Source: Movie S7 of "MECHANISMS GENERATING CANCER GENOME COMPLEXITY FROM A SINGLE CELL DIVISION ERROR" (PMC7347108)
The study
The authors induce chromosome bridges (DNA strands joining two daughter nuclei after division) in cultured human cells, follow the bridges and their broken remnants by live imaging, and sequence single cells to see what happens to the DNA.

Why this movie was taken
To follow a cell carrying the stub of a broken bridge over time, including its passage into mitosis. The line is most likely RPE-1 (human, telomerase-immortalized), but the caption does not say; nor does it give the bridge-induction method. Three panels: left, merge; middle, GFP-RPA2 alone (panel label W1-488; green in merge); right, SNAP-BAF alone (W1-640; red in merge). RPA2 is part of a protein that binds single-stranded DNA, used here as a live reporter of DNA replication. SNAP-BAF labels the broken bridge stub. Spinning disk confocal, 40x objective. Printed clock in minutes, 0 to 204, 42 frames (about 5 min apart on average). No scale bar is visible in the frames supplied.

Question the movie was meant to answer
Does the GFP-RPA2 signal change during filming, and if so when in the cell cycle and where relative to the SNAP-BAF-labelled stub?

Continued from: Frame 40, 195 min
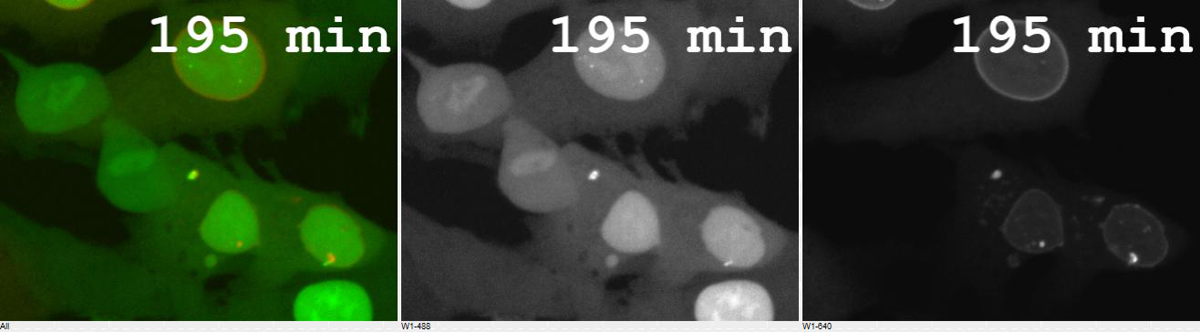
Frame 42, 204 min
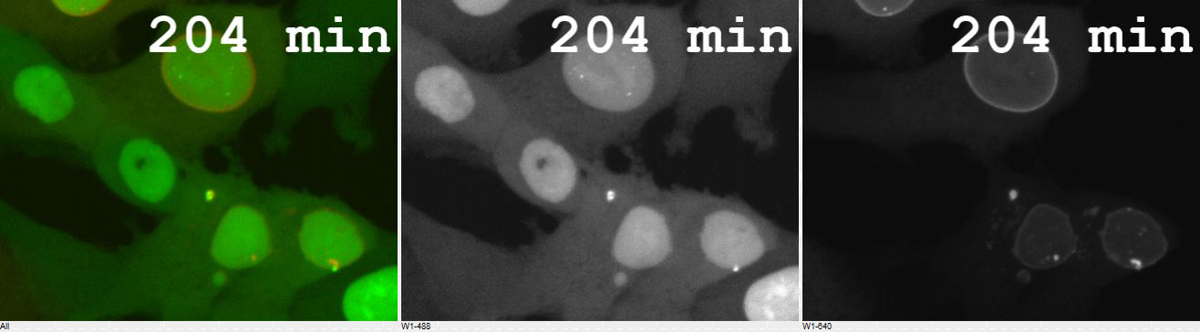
The neighbour's daughters rapidly rebuild import-competent nuclei: RPA2 goes from faint bands over their chromatin to full, rounded nuclei within about 9 min, as both cells respread. Neither holds a bright RPA2 focus. Their re-formed nuclei show no BAF rim, which strengthens the reading that they express little SNAP-BAF. A dark hole in one nucleus is probably a re-forming nucleolus or a gap left by ring-shaped chromatin.

The stub-bearing daughters stay in early G1. The rod's RPA2 streak swings outward by 199 min, then appears as a compact bright spot just outside the BAF hook at 204 min, so turning explains its weaker contrast at 195 min better than RPA loss. The terminal focus also stays bright, unlike the dim micronucleus, about 90 min after anaphase.

Across the movie, the thread shows no clear RPA2 in interphase, while the terminal mass gains some gradually and loses it as the nuclear barrier fails. RPA2 then rises on both parts after mitotic entry, far more strongly on the former mass, and persists on both large pieces into G1. This fits mitosis-triggered replication, but resection remains possible because DNA synthesis was not measured.

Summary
A chromosome-bridge stub, a thread and terminal mass heavily loaded with SNAP-BAF, stays attached to or beside an interphase nucleus from 0 to 79 min. Its DNA is probably poorly enclosed. The nucleus imports GFP-RPA2. The thread shows no clear enrichment, but RPA2 on the mass climbs gradually, its brightest point matching the nuclear level by 54 min. The cell migrates, its nucleus rotates and appears to wind in the thread, and then it rounds up.

Between 79 and 85 min the nuclear barrier fails, releasing RPA2. BAF falls on the stub, probably through mitotic phosphorylation, and the mass loses most of its RPA2. RPA2 first marks the thread at 85 min, is clear on the thread and terminal focus by 89–94 min, and rises about threefold at the focus from 89 to 110 min.

Anaphase is visible by 114 min and a furrow by 119 min. BAF reloads on the chromatin and nuclei rebuild. One daughter receives the rod; the other receives the terminal focus and a tiny RPA2 spot that joins its chromatin. Both large pieces keep RPA2 in early G1 to 204 min, the focus clearly separate from its main nucleus and the rod at its nucleus's edge.

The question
Yes: GFP-RPA2 changes on the stub, most sharply after mitotic entry. In interphase it is absent from the thread and rises slowly on the mass (0–74 min), as bound RPA2, a trapped pool or crowding in a shrinking mass. After that signal is lost, RPA2 appears on the thread at 85 min, marks the thread and former mass at 89–94 min, and intensifies at the focus by 110 min. It persists through division into G1 (124, 164, 204 min), while the main chromatin shows no comparably bright foci. A mitotic neighbour shows none either, although it has no visible BAF-labelled stub. In Movie S8 of the same study, a micronucleus likewise gains bright RPA2 foci within a few minutes of the main nucleus releasing its pool. The movie answers timing and location clearly for this one cell. It answers the replication question only partly: in other work under-replicated DNA can persist into mitosis and be copied there (PMC9911744), which fits, but RPA2 reports single-stranded DNA, so end resection or newly accessible older sites could contribute.

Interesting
1. RPA2 rises as BAF falls at mitotic entry, and in G1 the two occupy partly different segments (164, 204 min). BAF may shield double-stranded DNA from nucleases or replication factors. BAF later returns to both pieces without displacing RPA2, so simple competition is not enough. The offset is fairly certain, the causation speculative. Test: express non-phosphorylatable BAF or inhibit VRK1, and measure RPA2 alongside EdU incorporation.

2. The terminal focus stays RPA2-bright, while a separate small body, probably a micronucleus, holds only modest, even RPA2 (204 min). Import alone therefore poorly explains the focus, and its single-stranded DNA probably lasts. Confidence is moderate. Test: apply native single-stranded DNA staining, an import reporter, and γH2AX and lamin labelling.

3. The interphase nucleus seems to wind in its stub (54–74 min), which could strain or break DNA. Rotation is well supported: the BAF focus turns about 135° from 59 to 74 min, and the nuclear RPA2 pattern turns with it during much of this time. Damage is unproven, since the thread gained no RPA2 and the mass's slow gain began earlier. Test: image in three dimensions with a lamin marker, disrupting actin or nucleus–cytoskeleton links, and score stub breakage and later RPA2.

